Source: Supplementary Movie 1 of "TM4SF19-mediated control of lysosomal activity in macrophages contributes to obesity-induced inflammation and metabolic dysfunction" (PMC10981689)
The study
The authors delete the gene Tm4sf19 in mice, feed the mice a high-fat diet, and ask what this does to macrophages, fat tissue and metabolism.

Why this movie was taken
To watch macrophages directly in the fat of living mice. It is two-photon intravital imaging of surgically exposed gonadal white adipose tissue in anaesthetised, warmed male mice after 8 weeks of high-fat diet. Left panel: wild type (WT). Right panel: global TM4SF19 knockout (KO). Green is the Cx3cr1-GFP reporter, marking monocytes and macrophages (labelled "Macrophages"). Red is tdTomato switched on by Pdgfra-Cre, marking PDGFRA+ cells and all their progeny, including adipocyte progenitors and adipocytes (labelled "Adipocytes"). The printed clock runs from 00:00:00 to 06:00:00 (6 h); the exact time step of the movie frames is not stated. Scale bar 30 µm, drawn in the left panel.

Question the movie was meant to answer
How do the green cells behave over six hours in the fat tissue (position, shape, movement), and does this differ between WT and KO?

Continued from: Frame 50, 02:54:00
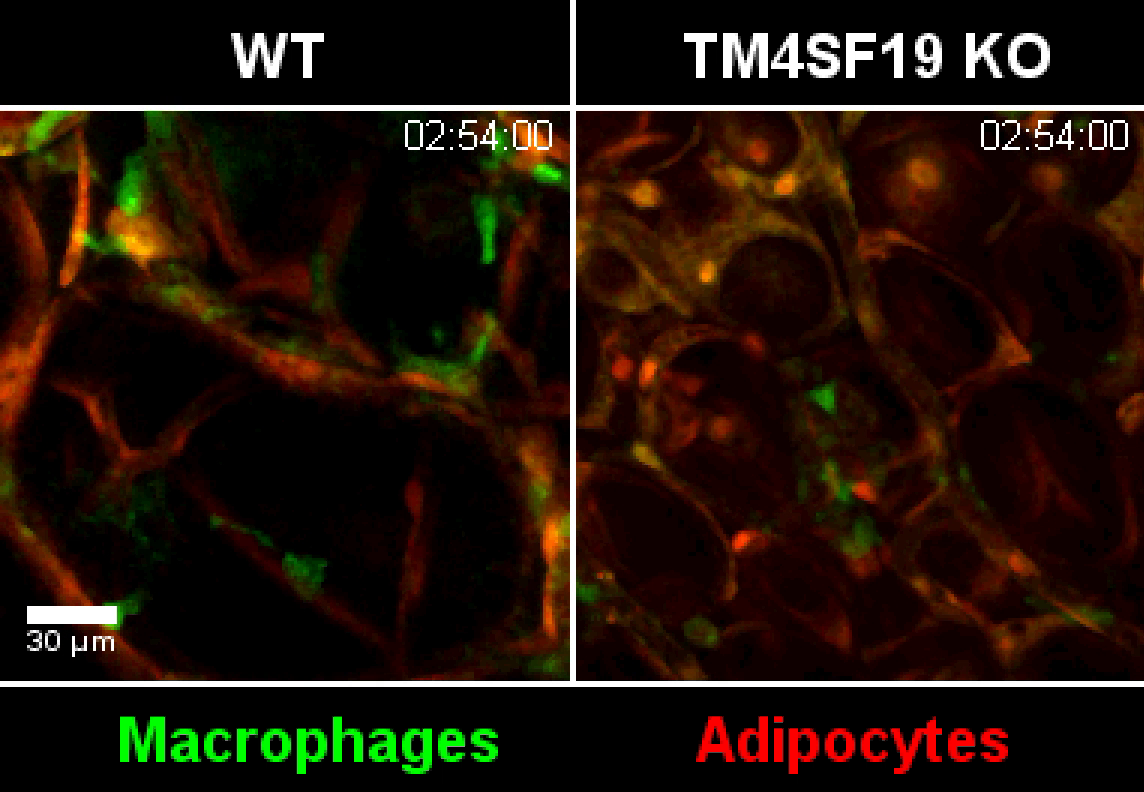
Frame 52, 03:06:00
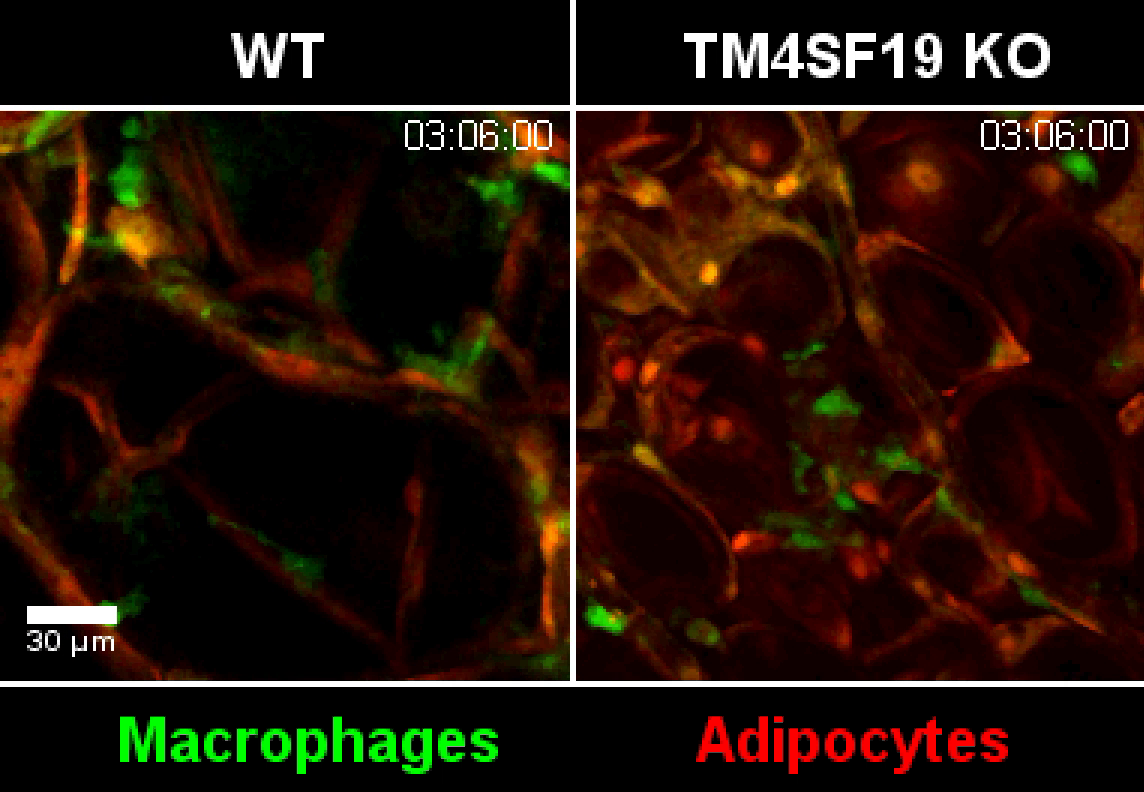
KO macrophages are actively reshaping at the surface of one adipocyte, next to the branching strand. The triangular cell broadens to about 15 µm by 03:00, then becomes angular again while shifting only a few micrometres, which fits probing more than travel. Nearby, lacy GFP patches resolve into curved, narrow forms. A rod-shaped cell appears by the strand at 03:00 and is replaced by branched GFP six minutes later, probably as it spreads. Neighbouring rims hold position and sharpen, so defocus alone cannot explain the gathering, although a plane change may reveal cells. GFP does not encircle the adipocyte, so this is still not a crown. Other KO cells brighten at the field's edges, perhaps by entry.

In WT, the motile cell ends its stretched phase: by 03:00 it has contracted into a lobed body some 10-13 µm along the border, about 2 µm/min, then slows beside another GFP cell, perhaps making contact. The isolated macrophage stays anchored as its body narrows along its process, suggesting flattening, though its dimming could reflect depth.

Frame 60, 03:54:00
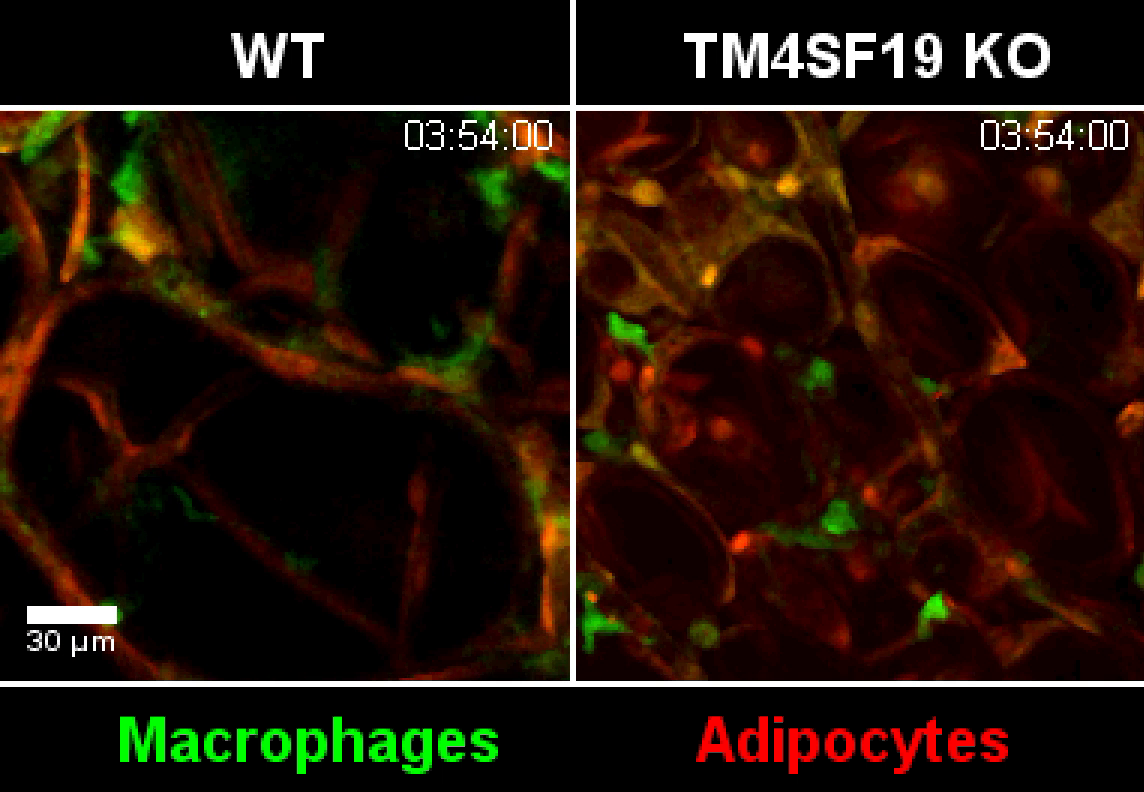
KO macrophages alternate between probing in place and fast crawling. The narrow GFP patch at the top of the gathering brightens into a compact cell by 03:12, stays put, then bends and stretches. After 03:30 it squeezes between two adipocytes as a streamlined cell, covering nearly 30 µm in six minutes, then slows, branches and elongates again farther along the stroma. Rims stay still, so this is probably actomyosin-driven crawling through a confining gap. Another bright cell near the branching strand winds over a path of about 75 µm yet ends about 28 µm from its start, suggesting local search. The triangular cell stays, stretching to about 25 µm before shortening.

The lacy KO patches fade as a compact, tailed cell brightens beside a tdTomato-bright body. Together with the departure above, this makes my proposed gathering look transient rather than an assembling crown, though a depth change could contribute.

In WT, the patroller probably rests at the far end of its adipocyte border, where a compact GFP cell shuffles within about 10 µm. The macrophage beside the tdTomato-bright stromal body sends a process of roughly 20 µm past the neighbouring rim by 03:18 and shortens it by 03:30, a probing cycle. A bright cell is seen for one frame only in the WT stroma (03:36) and over a KO adipocyte (03:24), so some cells pass too fast for this sampling or cross the plane. The isolated macrophage's body nearly disappears while its surroundings hold position, consistent with thinning or leaving the plane.

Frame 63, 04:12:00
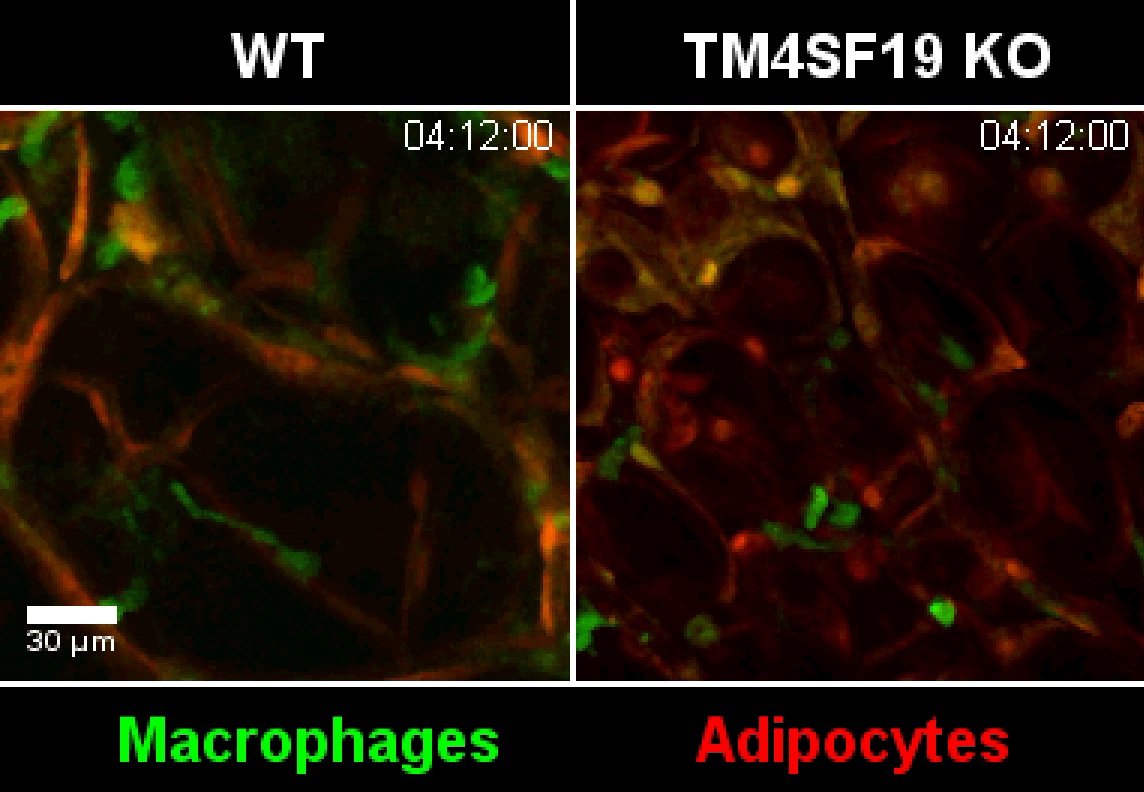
WT macrophages here include a cell that travels and one that stays anchored with a very long extension. The compact GFP cell at the far end of the adipocyte border, probably the former patroller, heads back toward the border cluster, moving about 30 µm, mostly after 04:00. It stretches along the rim until it nearly meets the cluster's settled arm, then shortens beside it, consistent with crawling followed by contact. The isolated macrophage returns as a body joined to a process, together about 50 µm long, that runs alongside a thin tdTomato-labelled line, perhaps guided by that adipocyte or stromal edge. Its lattice-like neighbour reappears too. Field-wide haze brightens at the same moment, so a depth or signal change probably exposed them; their earlier fading need not have meant thinning.

In the KO, the GFP mass beside the tdTomato-bright body curls, then resolves into a rod and a compact cell. These were probably overlapping cells coming apart; no mitotic rounding supports division. Nearby, an irregular cell becomes needle-like and is lost at the field's edge by 04:06, probably by crawling out. Another bright cell alternates between angular and rounded forms in place. KO macrophages therefore still both probe and migrate.

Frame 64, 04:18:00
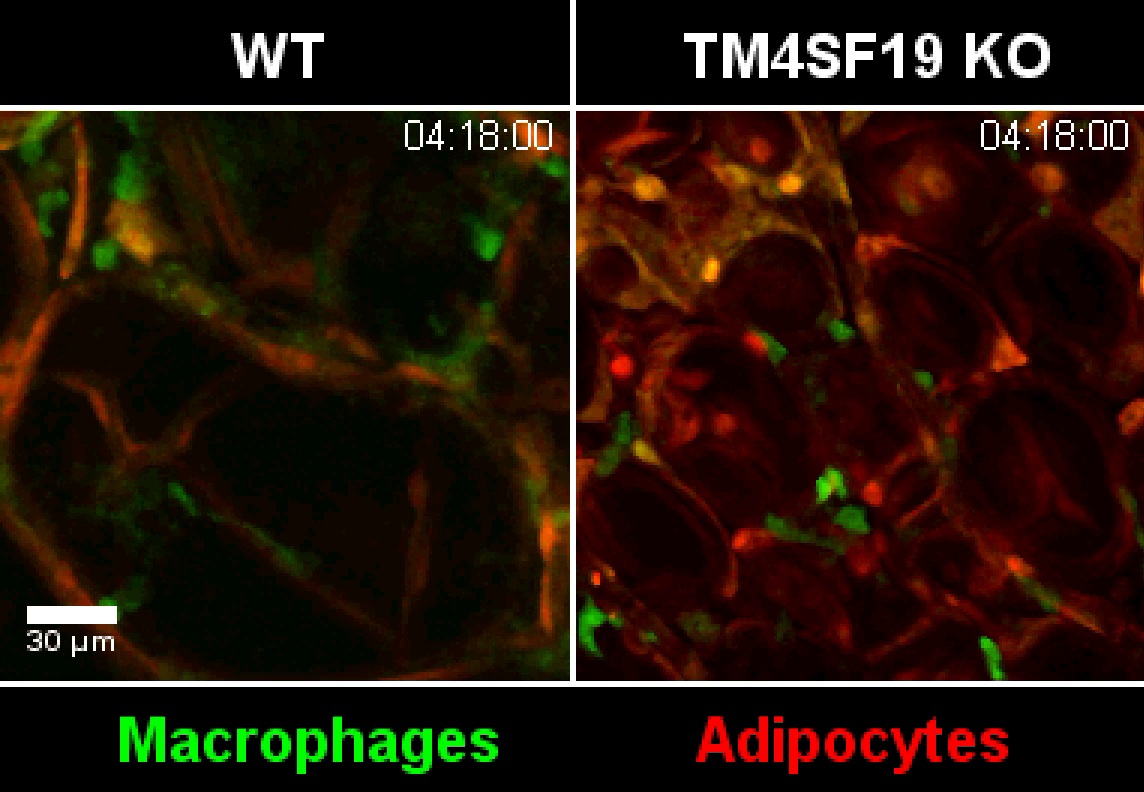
A WT macrophage, probably the former patroller, breaks off its approach to the border cluster's arm: its GFP body rounds up about 15 µm back along the border it came by, leaving the dimmer arm where it was. The contact was therefore probably brief, with actomyosin contraction pulling the cell back. Surrounding rims barely move. The isolated macrophage keeps its place, but its body and process dim, perhaps with depth.

In the KO, the bright cell I described as alternating shape in place has probably left: its rounded body is gone and a similarly bright, elongated cell lies about 23 µm away. If they are the same cell, it moved nearly 4 µm/min (assuming a shared scale), switching from probing to polarised crawling. The rod beside the tdTomato-bright body folds into a forked arch while its compact neighbour shifts little. A GFP cell now abuts another tdTomato-bright body at an adipocyte border, but sharper rims there mean a plane change could have revealed it.

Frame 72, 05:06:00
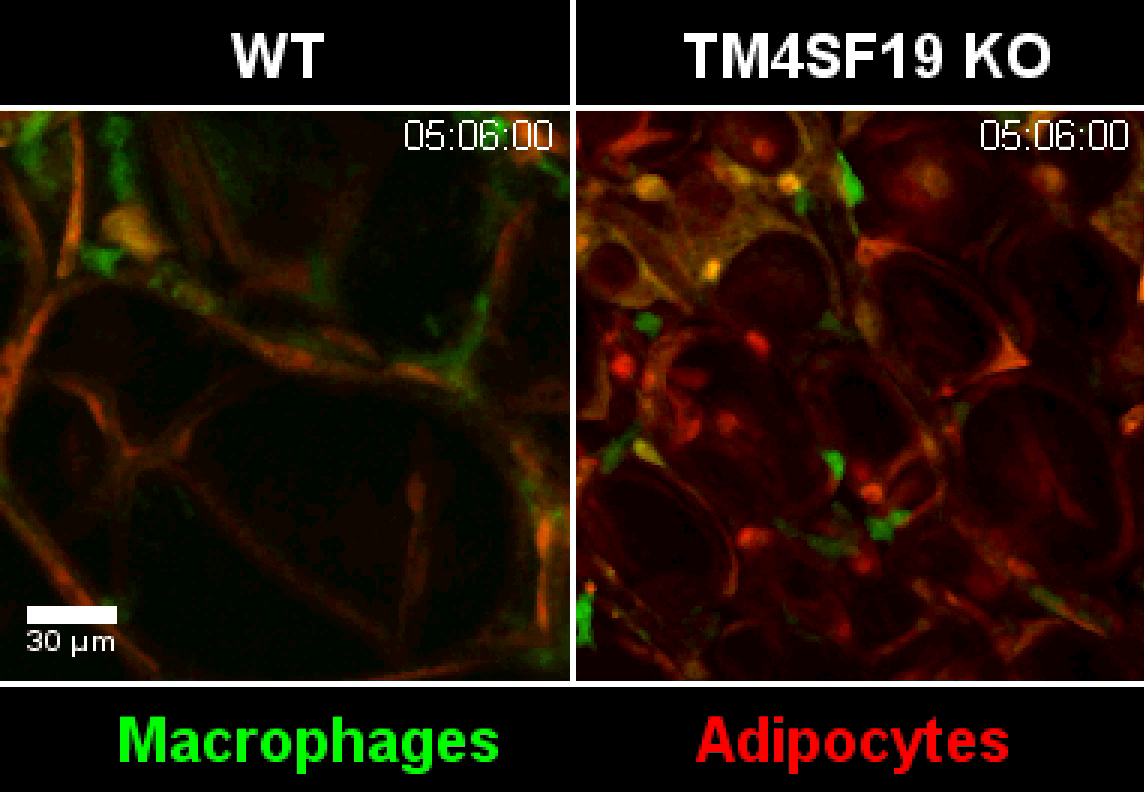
KO macrophages keep switching between crawling and local search. The GFP cell I suggested a plane change had revealed beside a tdTomato-bright body does migrate: it stretches along the adipocyte border, covers about 20 µm by 04:24 and 20 µm more by 04:36, then slows and rounds at a junction (assuming a shared scale). Rims hold still, so this is probably actomyosin-driven crawling guided by the adipocyte surface. Another cell comes into view at the field's edge beside the branching strand after 04:36, stretches to about 25 µm by 05:00, then shortens as it advances, as if pulling up its rear. The bright forked cell instead cycles through rod, lobed and triangular forms near one border, consistent with probing. The fast cell near the opposite edge leaves the field.

In WT, the cell that retreated from the border cluster moves about 17 µm farther away, stretching, by 04:24, then is lost from view. The cluster's arm persists, supporting a settled macrophage. The isolated macrophage fades along with the surrounding haze, so a depth change is likelier than departure.

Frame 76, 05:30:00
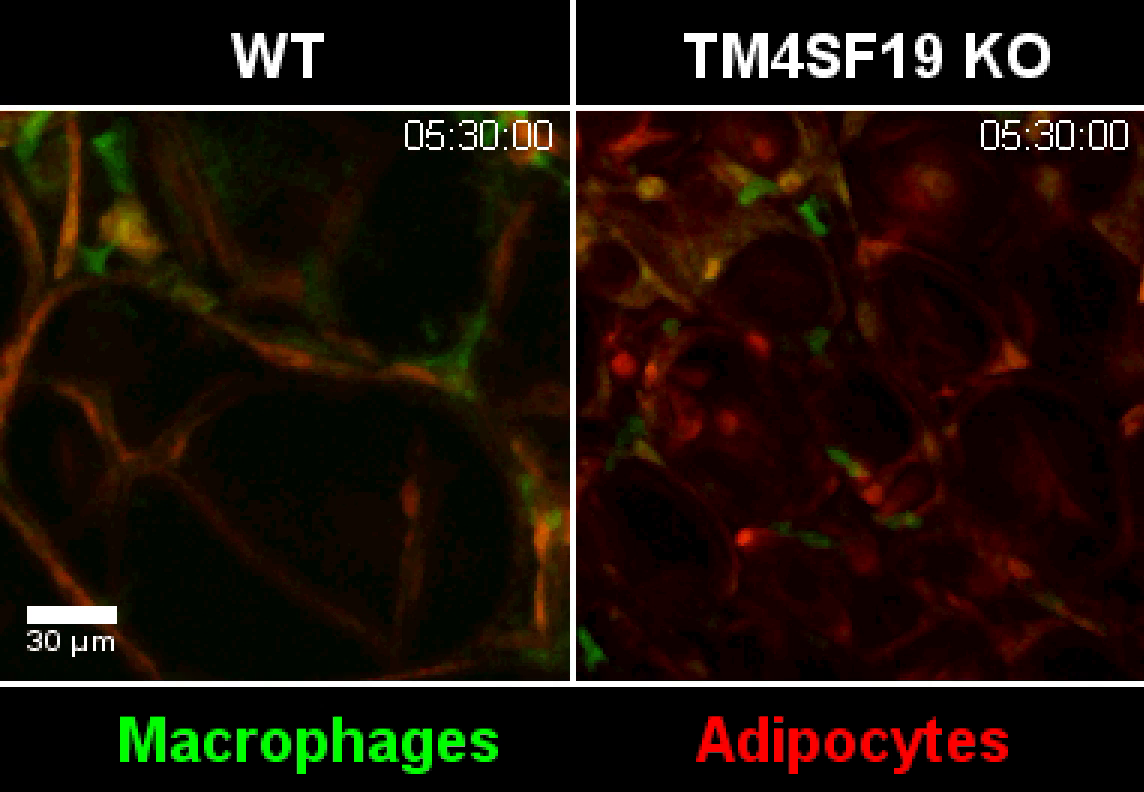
One KO macrophage or monocyte may cross the branching strand (probably a vessel), in which case these cells do not simply follow it as a track. The bright cell beside it branches at 05:12. By 05:18 only a small remnant stays there, with dim GFP across the strand, and by 05:24 a compact bright cell lies about 19 µm away on the other side, then elongates and shifts partly back. Squeezing over or under the strand would explain the brief dimming. Another GFP cell has become clear on that far side since 05:18, however, so two cells changing depth could look similar.

Another KO cell repeatedly samples a tdTomato-bright body: it throws out a pointed arm that nearly touches it at 05:12, withdraws by 05:18, then stretches toward it again. Such cycles suggest actin-driven protrusion and retraction without commitment to migrate. The junction cell moves about 8 µm, then stops. The whole KO field dims by 05:30, so fainter cells there are not necessarily thinning.

In WT, the border cluster's arm holds its place; a stromal cell merely becomes more angular, consistent with settled macrophages.

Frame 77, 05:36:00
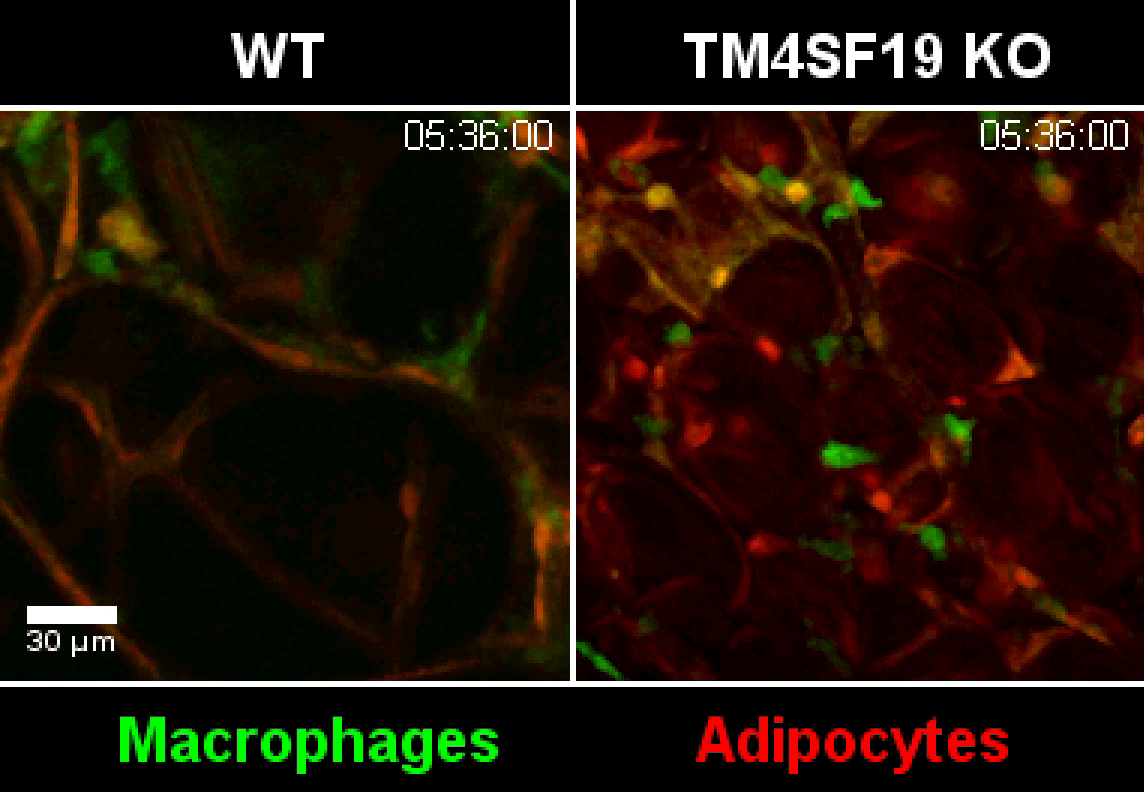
A KO macrophage again samples and withdraws from the tdTomato-bright body. Its arm toward that body is gone, and the cell is now a broad, tapered wedge with its blunt end pointing away. Retraction of the protrusion by actomyosin contraction probably explains this. Its neighbour, the compact cell that came apart from the GFP mass at 04:06, gathers from a flat strip into a compact form roughly 8 µm farther along, beyond the roughly 4 µm shift shared by neighbouring tissue (assuming a shared scale). The junction cell, by contrast, only moves with the tissue, so it has settled for now.

At the branching strand, two bright GFP bodies now lie on opposite sides where one was obvious before. They could be one cell straddling it or two separate cells, so a crossing remains uncertain. Another bright cell appears at an adipocyte junction, but the KO field has also brightened and sharpened, so a depth change may have revealed it.

In WT, the angular stromal cell rounds up in place and the border cluster's arm persists, consistent with settled macrophages that still reshape.

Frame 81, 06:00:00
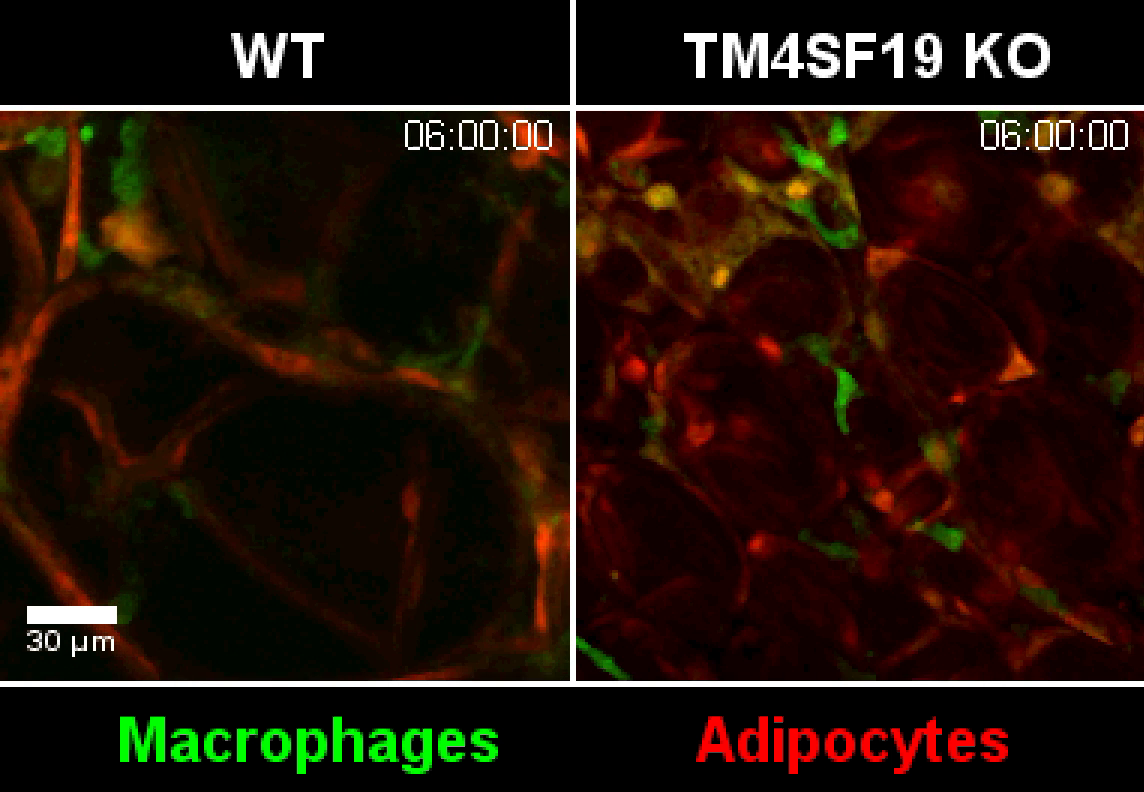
A KO macrophage abandons local search and crawls away. The cell that kept sampling a tdTomato-bright body first moves about 15 µm up to it by 05:42 and stretches beside it, then reverses. It covers about 20 µm in the six minutes to 05:54 and about 11 µm more by 06:00 (assuming a shared scale), narrowing toward dim GFP near the branching strand. Rims hold still, so this is probably actomyosin-driven crawling after a brief contact. Its compact neighbour only stretches in place.

At the strand, one GFP body shortens, then elongates, while another draws out into a hook more than 30 µm long. Their persistence as separate forms favours two cells, making a single cell crossing less likely.

In WT, the border cluster's arm resolves into two thin branches without relocating, consistent with anchored probing. Faint GFP re-emerges at the rim junction where the isolated macrophage's process tip and lattice-like neighbour lay, so they probably remain there, out of focus.

Over six hours both genotypes show anchored and motile cells, and no complete crown forms; in explants, crowns took about 24-48 hours to assemble (PMC8179930). Travel is more often visible in KO from 02:00 on, but one plane each cannot establish a genotype effect.

